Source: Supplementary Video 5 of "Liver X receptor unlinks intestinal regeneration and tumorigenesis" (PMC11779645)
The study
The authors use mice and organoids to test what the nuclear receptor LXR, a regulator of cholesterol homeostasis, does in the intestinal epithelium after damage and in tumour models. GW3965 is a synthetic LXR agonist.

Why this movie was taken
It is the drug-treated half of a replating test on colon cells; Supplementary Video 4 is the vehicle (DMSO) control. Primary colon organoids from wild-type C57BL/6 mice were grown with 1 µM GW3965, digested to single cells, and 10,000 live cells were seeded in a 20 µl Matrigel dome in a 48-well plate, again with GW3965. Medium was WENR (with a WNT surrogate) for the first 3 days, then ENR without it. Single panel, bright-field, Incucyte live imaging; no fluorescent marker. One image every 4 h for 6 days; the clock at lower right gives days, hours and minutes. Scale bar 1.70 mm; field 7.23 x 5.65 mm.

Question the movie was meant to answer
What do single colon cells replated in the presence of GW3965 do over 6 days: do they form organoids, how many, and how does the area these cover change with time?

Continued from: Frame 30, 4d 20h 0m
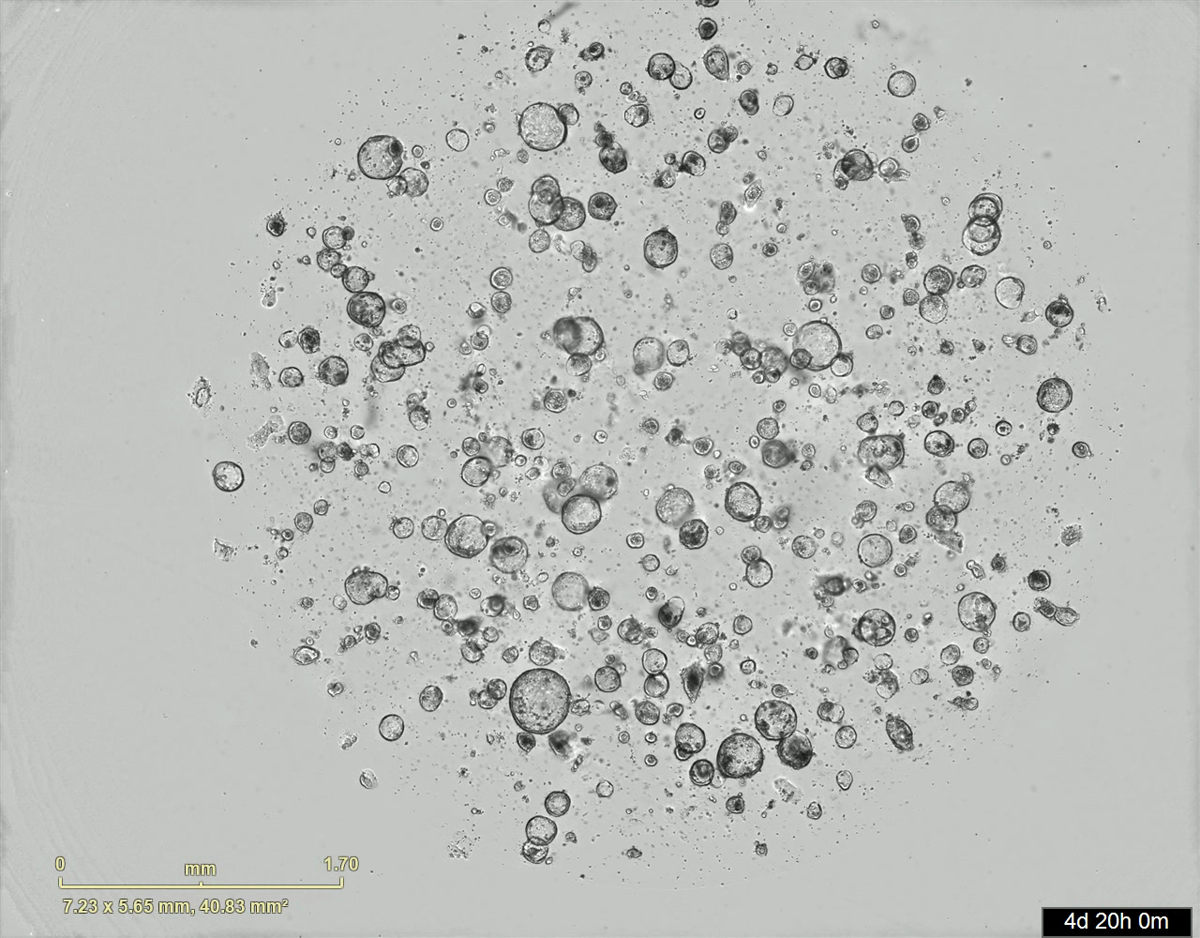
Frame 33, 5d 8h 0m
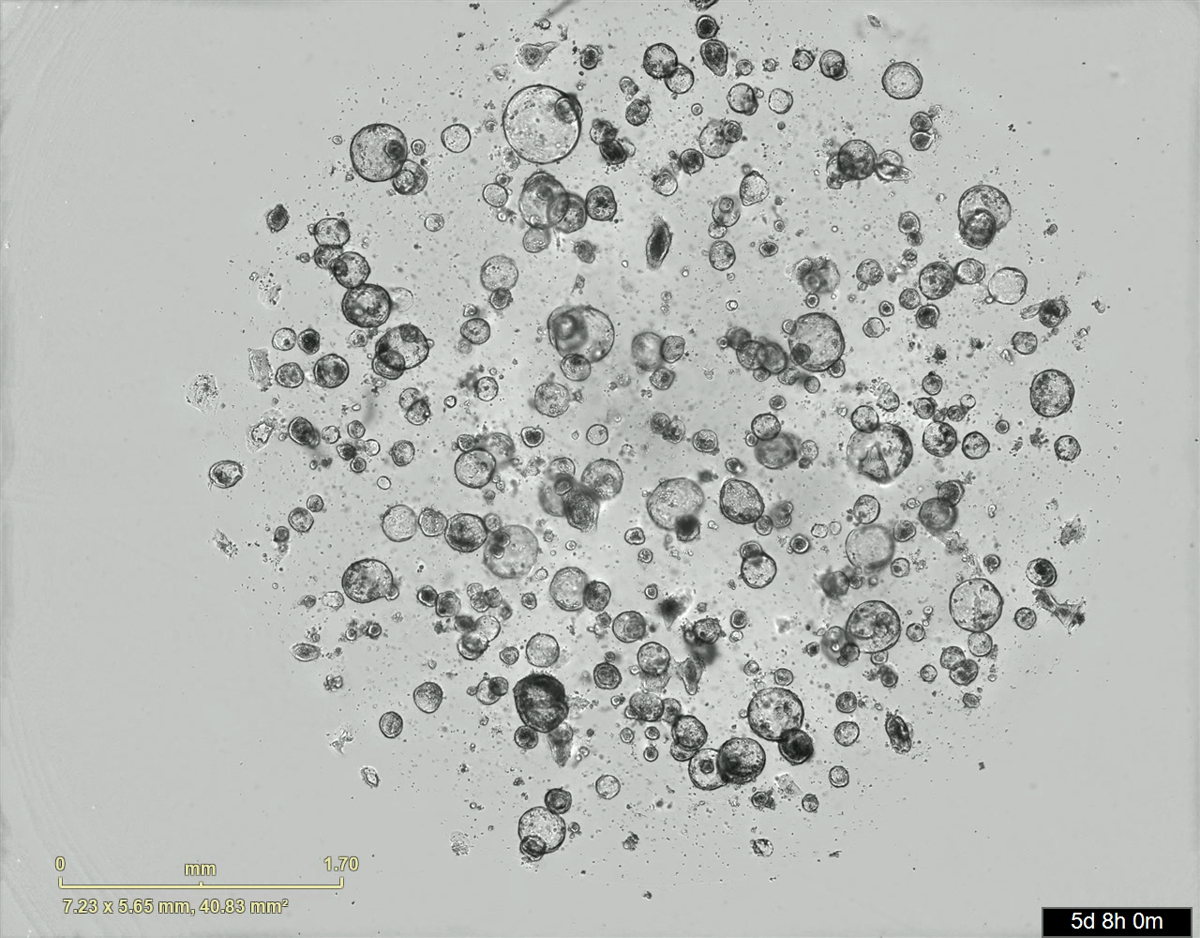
Size is not protecting the colon cysts: the largest one stalls near 370 µm, darkens by 5d 4h, and by 5d 8h is smaller, less round and nearly opaque. Fluid loss and crowding of its wall probably explain this, with shed or dying cells adding to the opacity.

Another cyst, nearer the dome margin, takes over as largest, swelling from about 290 to 470 µm while its wall stays thin and clear. That is about 2.6 times the surface and over four times the volume in 12 h, so secretion and stretching probably outpace division.

The repeatedly refilling cyst near the old leader climbs to about 350 µm at 5d 4h, then drops to about 280 µm within 4 h, supporting the leak-and-reseal reading. A 200 µm cyst instead collapses by 5d 0h into a dense spindle and does not recover, so its epithelium probably no longer seals or secretes.

Many neighbours still expand without clear budding, so covered area depends on each lumen's filling state as well as growth.

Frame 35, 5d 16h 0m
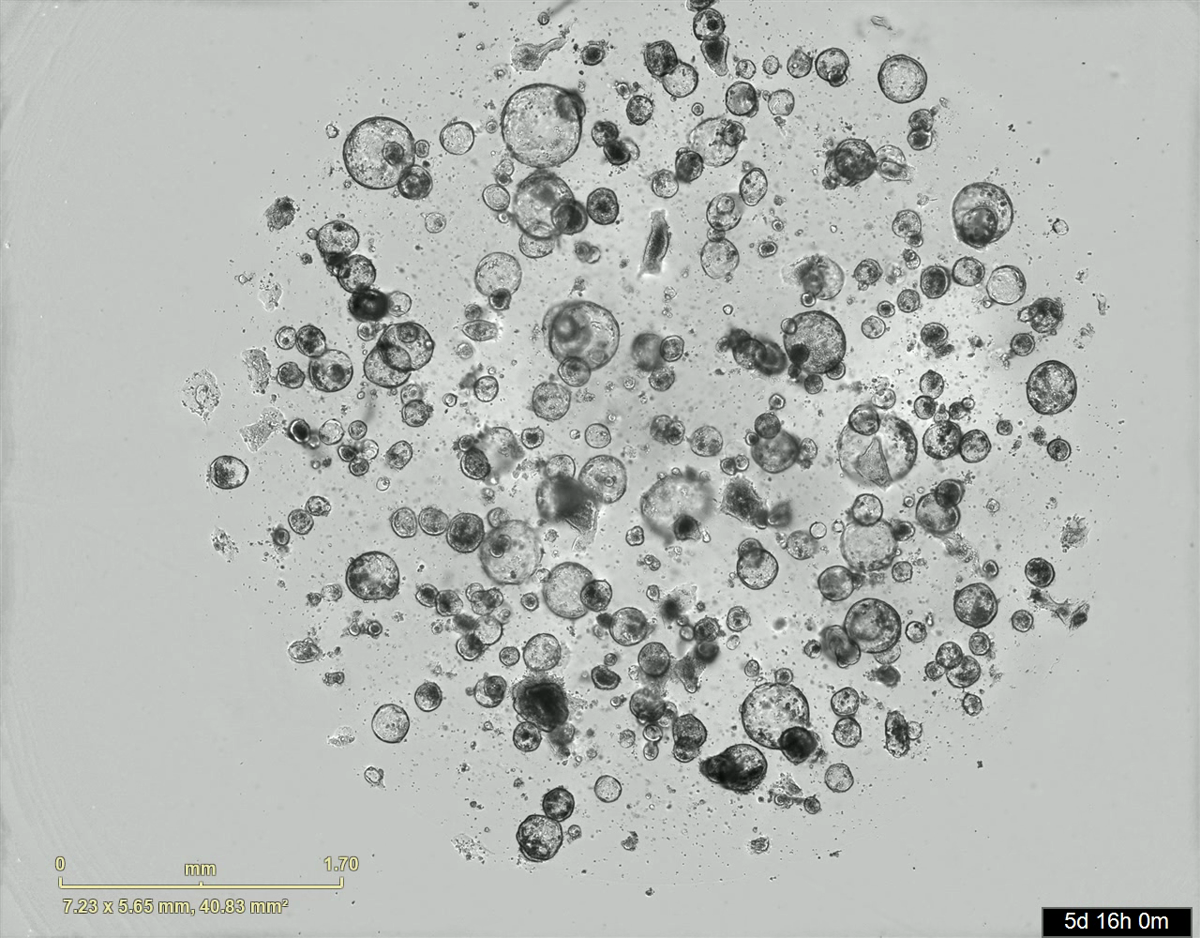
The colon epithelium keeps inflating overall, but more large cysts are losing their lumens. The leader levels off at about 470-500 µm while its wall darkens. Others keep filling: one near the dome margin goes from about 350 to 440 µm, and the cyst formed by fusion at 4d 16h goes from about 380 to 490 µm. The fused cyst stays one rounded body with no partition between the original two lumens, so the joined epithelium can hold and raise lumen pressure. Neither shows an abrupt jump, so secretion and stretching probably still add to division.

Losses take several forms. A cyst of about 220-240 µm collapses within 4 h into a dark mass against its larger neighbour, while a 300 µm cyst shrinks and blackens over 8 h to about 220 µm. A mid-dome cyst turns angular, then into a ragged patch, perhaps emptied epithelium attaching to the plastic. Several others deflate by 5d 16h while staying round, including the repeatedly refilling cyst and one near the margin that falls from about 330 to 270 µm, consistent with leakage.

The former leader stays opaque with a ragged fringe and the dense spindle does not refill, suggesting they have lost the ability to seal or secrete. Clear budding remains absent, and GW3965's contribution still needs the control.

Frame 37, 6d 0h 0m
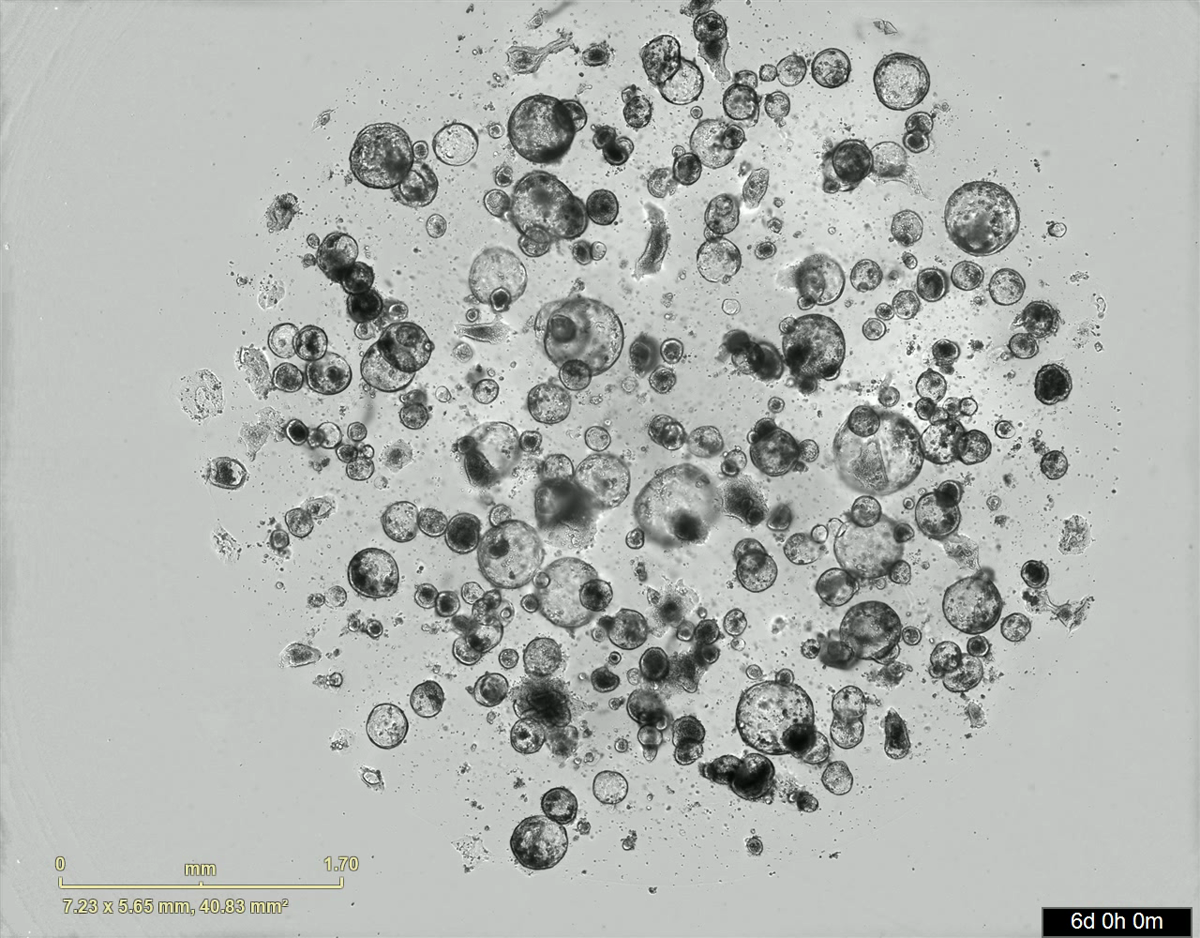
Six days after seeding, the colon cysts are still inflating and emptying side by side. The previous leader drops from about 490 to 360 µm within 4 h, darkening as its wall crowds inward, then regains about 400 µm by 6d 0h. This again fits leak, reseal and renewed secretion. A cyst near the dome margin swells from about 440 to 480 µm, then falls to about 390 µm, while another marginal cyst shrinks from 300 to 230 µm and turns nearly opaque without refilling.

Elsewhere filling wins. The cyst formed by fusion becomes the largest at about 540 µm, so pooled walls and lumens helped build it. A marginal cyst grows from about 270 to 355 µm, but it had measured about 330 µm at 5d 8h, so much of this is refilling rather than new epithelium. Another pair near the margin probably fuses at about 5d 20h: the smaller body's outline disappears and one sphere of about 430-450 µm remains, although overlap at different depths could look similar.

Single colon cells in GW3965 can thus rebuild secretory epithelium. About 330 bodies wider than 50 µm were separable around day 3, near 3% of the cells seeded; crowding and fusion now prevent a reliable final count. Covered area has risen broadly, but it combines cell number with lumen pressure, and clear budding never appeared. Whether LXR activation raised survival, division or secretion requires the DMSO control and cell-level markers.

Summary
Single mouse colon cells, supported by Matrigel and growth factors, rebuilt hollow epithelium in GW3965. They showed no clear growth at 4 h. A minority became slightly larger, pale-centred bodies from about 12-16 h, and many were clear cysts of up to 60-70 µm by 1d 20h, while most seeded bodies never grew. The largest cysts reached about 110 µm at 2d 16h and 170-180 µm at 3d 12h, continuing through the planned WNT surrogate withdrawal, then about 300 µm by 4d 8h, 470 µm by 5d 8h and 540 µm by 6d. Division probably supplied wall cells, while secretion into a sealed lumen and wall stretching probably drove much of the late swelling. From about 3d 4h fates diverged: some cysts kept filling, some shrank and refilled within hours, and others turned dense or ragged without recovering. Two cysts fused between 4d 12h and 4d 16h, and their product became the largest cyst; a second fusion is probable near 5d 20h. No clear budding appeared.

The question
Yes, single colon cells replated in GW3965 form organoids, although a few founders were pairs or clumps. About 330 bodies wider than 50 µm could be separated around day 3, near 3% of the 10,000 seeded. This includes some clumps and flat patches, and crowding, fusion and the cropped dome edge prevent a reliable final count. Their covered area rises from roughly 0.4 mm² at 1d 20h to 1.5 mm² at 2d 16h, 3 mm² at 3d 12h, 9 mm² at 5d 8h and 12 mm² at 6d, the late values inflated by overlap. Because the separable number stops rising around day 3, later area gain comes mainly from enlarging cysts.

The DMSO movie, measured the same way, shows a similar number around day 3 (about 330) but less area (about 2.3 mm² at 3d 12h, 8-9 mm² at 6d) and smaller leaders, roughly 370-440 µm. This suggests larger organoids rather than more of them with GW3965. It compares one well with one well, however, and the GW3965 dome already held somewhat more detectable bodies before growth began. Replicate wells are needed, and area cannot separate survival, division and secretion.

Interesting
1. Several cysts shrink within 4 h and refill over the following hours; one does so repeatedly from 3d 4h. In pancreas and bile-duct-tumour organoids, similar cycles are modelled as rupture when division lags behind secretion [PMC7903752], and WNT removal lowers proliferation in mouse colonoids [PMC7906999], so withdrawal might favour leakage here. DMSO cysts also shrink and refill, so GW3965 is not required. The cycles are clear; rupture is moderately likely. Faster imaging with luminal dextran, EdU and CFTR inhibition, with and without WNT, would test it.

2. Ragged patches persist near the dome margin, some already present by 2d 16h, and the dense spindle of 5d 0h is longer and paler by 6d. Similar flat or elongated bodies occur in DMSO. Epithelium may be attaching to plastic and spreading, as in wound repair. The shapes are clear, attachment is only probable. Confocal stacks with E-cadherin and integrin staining, or non-adhesive plates, would test it.

3. Cysts stay unbudded but many darken after WNT withdrawal, in DMSO as well. Shed cells, differentiation or wall crowding could explain this; I have low confidence in any one. Cleaved caspase-3, Lgr5 and differentiation markers, with WNT maintained in parallel wells, would separate them.

